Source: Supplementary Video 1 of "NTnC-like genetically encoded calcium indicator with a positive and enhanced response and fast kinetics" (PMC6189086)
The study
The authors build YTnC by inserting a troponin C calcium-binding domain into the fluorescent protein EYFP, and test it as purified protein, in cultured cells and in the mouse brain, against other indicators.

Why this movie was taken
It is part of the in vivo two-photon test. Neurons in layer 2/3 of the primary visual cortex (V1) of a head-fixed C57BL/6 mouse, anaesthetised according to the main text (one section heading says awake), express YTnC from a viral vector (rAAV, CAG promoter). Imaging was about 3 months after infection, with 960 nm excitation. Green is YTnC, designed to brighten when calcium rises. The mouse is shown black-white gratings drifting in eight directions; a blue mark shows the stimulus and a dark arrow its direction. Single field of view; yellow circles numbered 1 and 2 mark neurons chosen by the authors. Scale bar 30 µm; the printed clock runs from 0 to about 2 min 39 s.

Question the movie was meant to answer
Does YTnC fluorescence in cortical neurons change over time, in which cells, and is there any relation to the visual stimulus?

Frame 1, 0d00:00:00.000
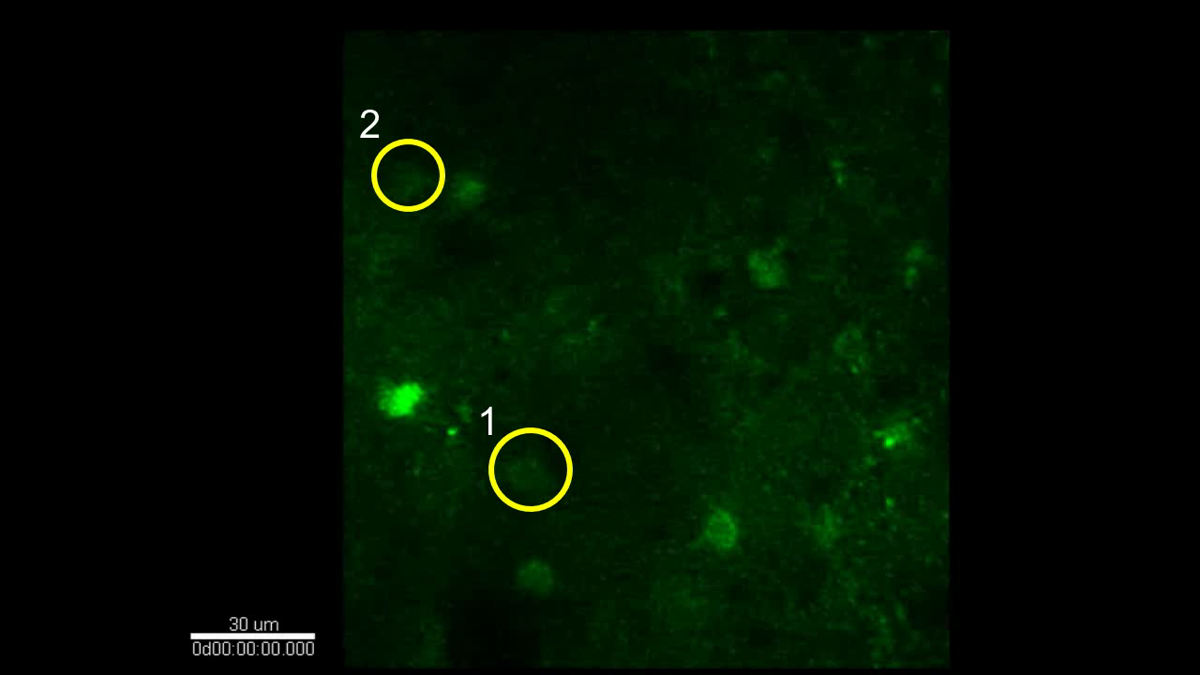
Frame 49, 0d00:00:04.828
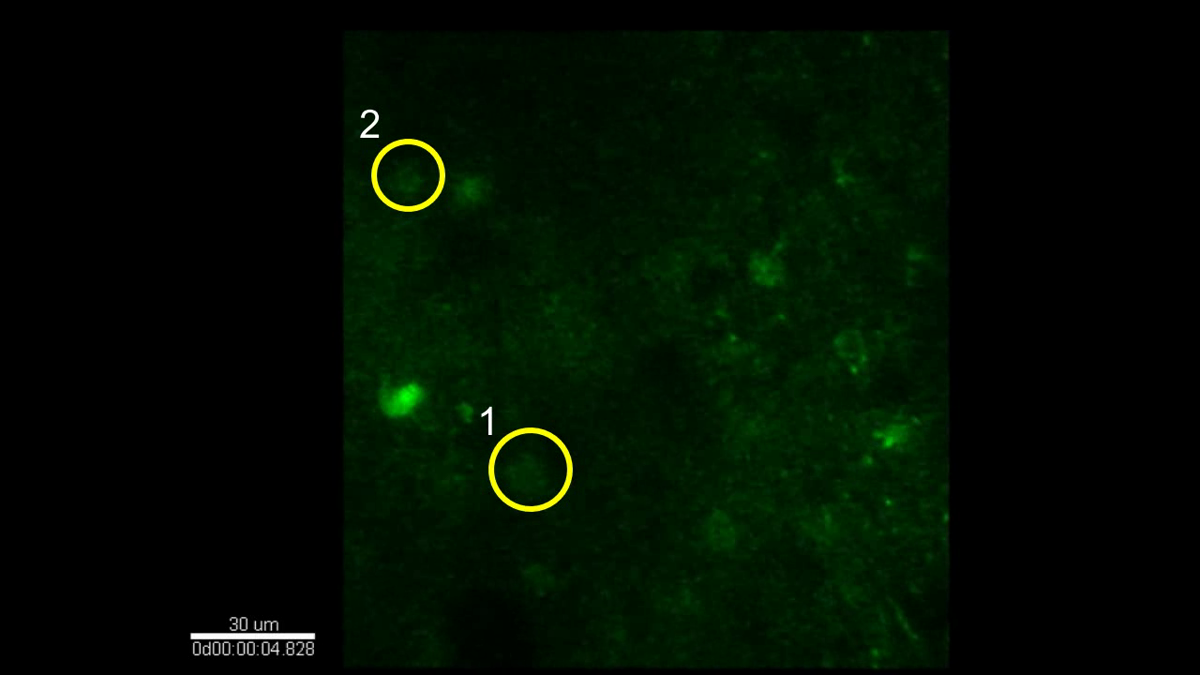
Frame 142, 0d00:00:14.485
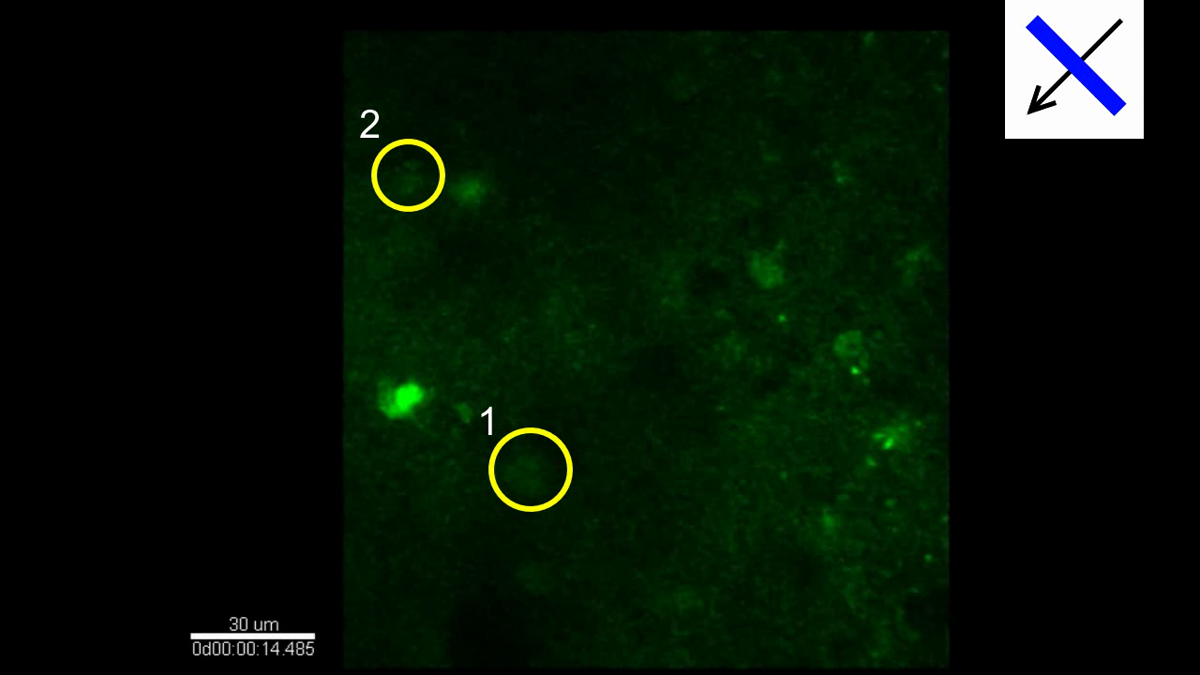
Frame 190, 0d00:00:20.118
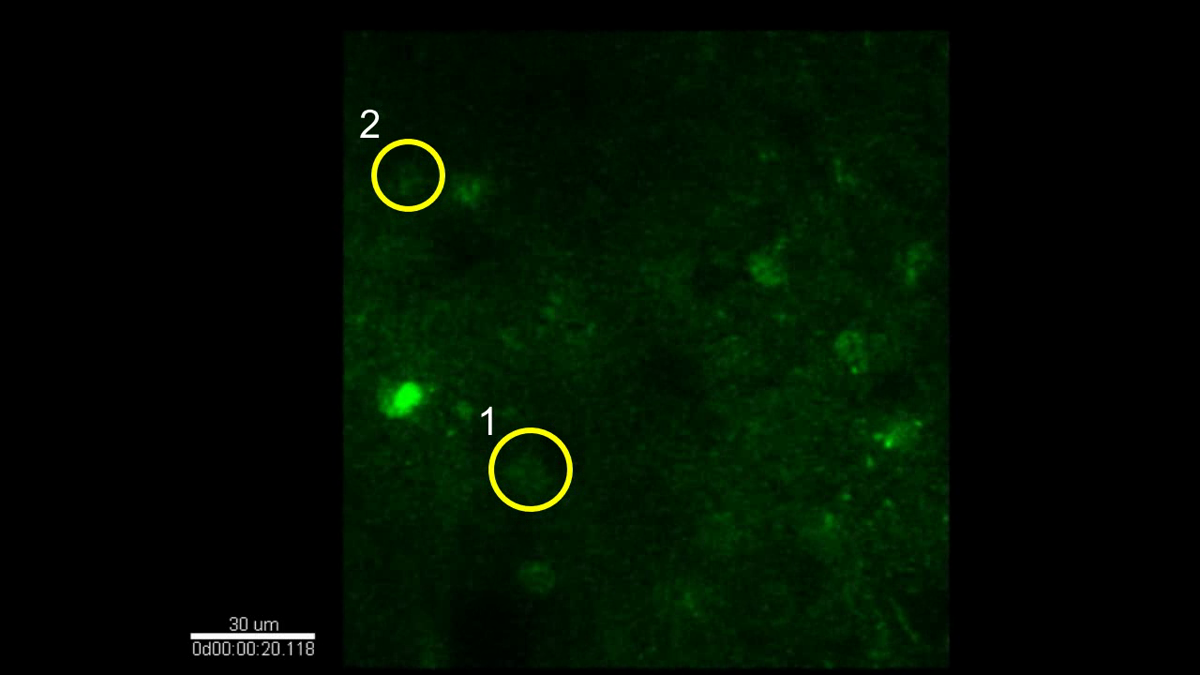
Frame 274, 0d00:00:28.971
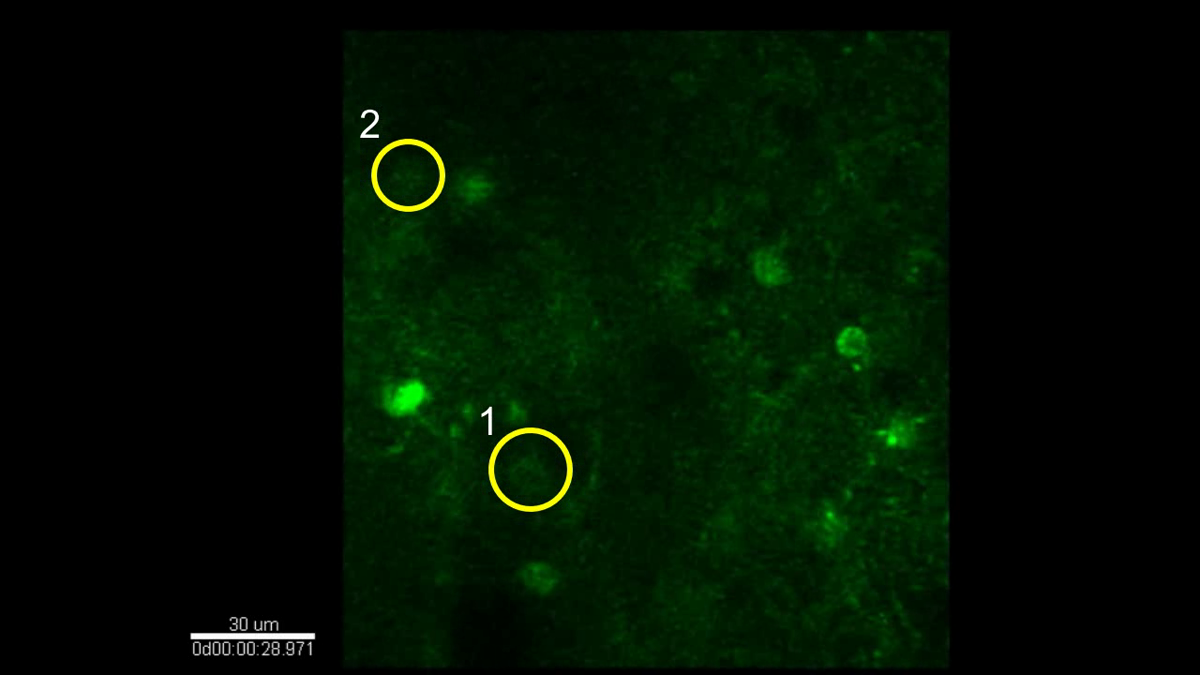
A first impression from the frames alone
A neuron active only in blank intervals, apparently suppressed by gratings of every direction. Seen: this soma is distinct at 0, about 22, 48, 68, 83, 101-105, 121 and 141 s, all without a grating marked or within about 2 s of one appearing. It is at the neuropil level through most of every grating. The delay after offset ranges from about 1 to 9 s, and at 49.9 and 70.0 s it is already dimming in the first marked images. Inference: spontaneous firing that gratings suppress fits better than a fixed OFF response. The authors did not circle this cell, and the background does not mention suppression. Known from other work: some mouse V1 interneuron classes can be suppressed by large high-contrast gratings, but the CAG promoter gives no cell identity here.

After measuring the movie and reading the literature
Visual neuron fires only between moving gratings
One unlabelled neuron in a mouse's visual cortex lit up only in the pauses between moving stripe patterns and started no activity in any of eight patterns, whichever way they moved, but one pass cannot tell whether the stripes silence it or the blank screen excites it.

What cannot be tested comes first: this is one cell in one pass of eight gratings. No other movie shows gratings, and the blank's brightness and the cell's type are unknown. The cause is therefore inference.

The observation holds. With repeated frames removed (199 images) and neuropil subtracted, the uncircled neuron starts 9 of 9 new rises in blanks and none in gratings, and is lower in 8 of 8 gratings than in the flanking blanks. Of ten cells measured it is the only one to do both. Chance is about 0.0017, or about 0.017 after allowing for ten cells. Beyond two seconds into a grating, it varies no more than empty neuropil. The same method recovers the authors' circled neurons firing in their gratings, and an unbiased map picks this cell as the strongest one lower in gratings. Drift and focus do not explain it. It is not strictly dark in gratings: five images in the first 1.6 s carry activity over from the blank.

The reader's explanation, spontaneous firing that gratings suppress, is partly supported. Four of seven blanks have strong activity more than four seconds after the grating ended, too late for a brief OFF response. But 5 of 9 rises start within one image of offset, and in three of seven blanks activity is mostly early and fades before the next grating. One timing test favours locking to offset (p = 0.009, post hoc), another does not (p = 0.58). The Methods call the blank a 'uniform dark display at mean', so darkness may drive the cell. No dip below baseline can be seen, because the cell sits at its floor, and bursts are not shown to be cut short by gratings. A neighbour with a weaker pattern starts rises in gratings too, so it is not a second case. I give suppression about 50% and a blank-driven response about 33%.

The paper does not report it. Fig. 5 plots only circled cells, and the text divides activity into grating-specific and non-specific. The supplement's V1 Methods and relevant legends add nothing on suppression.

The behaviour is of a known kind. Large high-contrast gratings of all directions suppress many VIP interneurons in layer 2/3 of awake mice (PMC7591255). What is left as new is one compatible cell under urethane. Calling it a VIP cell would be a guess. The authors' ten repetitions, aligned to grating offset, would test repeatability; a luminance-matched blank would separate the two main readings.

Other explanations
1. The blank itself drives the cell (OFF or dark response, variable latency, no suppression): about 33%. For: Methods call the blank 'uniform dark display at mean', so luminance may fall; 5 of 9 rises start within one image of offset (about 1.5 expected, post hoc p = 0.009); the last 3 blanks peak 0-1 images after offset. Against: 40.2 s blank has no rise for 6.5 s; 4 of 7 blanks have strong late activity; within-blank rotation finds no early bias (p = 0.58). The two timing tests disagree, so this rival stands.
2. Chance placement of spontaneous bursts, or a slow urethane rhythm near 20 s: about 11%. For: one cycle, regular timing, cell chosen after viewing; corrected p only about 0.017. Against: 9 of 9 and 8 of 8.
3. Another display effect, for example a cell tuned to small or low-contrast patterns: about 4%; untested.
4. Artefact: about 2%. Shift at most 0.4 px, uncorrelated with the signal (r -0.02, -0.05); image match to mean 0.974 on and 0.972 off; the change fills one soma outline. True axial shift was not measured directly; stable neighbours argue against it.

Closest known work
Nearest: PMC7591255 (opened; Millman 2020). Full-field 80% contrast gratings of eight directions suppress a substantial fraction of VIP neurons in mouse V1 layer 2/3, rarely other lines; it recalls that 1-5% of visual neurons are classically 'suppressed by contrast' and cites de Vries 2020 (not opened). Same: area, layer, large gratings in eight directions, no direction preference. Differs: awake, identified cells, many trials and contrasts. Left as new here: only that one unidentified cell behaves compatibly under urethane with YTnC, in one pass.
PMC7043888 (opened; Garrett 2020): VIP cells ramp between familiar images and are suppressed by onset; trained awake mice, sub-second timing.
PMC8758143 (opened by keyword): chandelier cells burst with arousal; no grating suppression found in the passages.
PMC6098074 (opened by keyword): calretinin cells, surround suppression only in the passages.
PMC9072422 (abstract only): ON/OFF domains in mouse V1, relevant to the OFF rival.
PMC6189086: source, opened.

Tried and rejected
Lateral drift, gross focus change and screen light as causes. A brief fixed OFF response as the sole account, because of strong late bursts in 4 of 7 blanks; a variable blank-driven response is not rejected. Active truncation at onset and a dip below baseline: not demonstrable. The neighbour at (537,573) as a repeat: rejected, it starts rises in gratings. Counting the opening rise as a tenth event: dropped. The neuron 1 size from a check is wrong because the yellow circle was segmented; not used. First crop missed the cell and was redone.

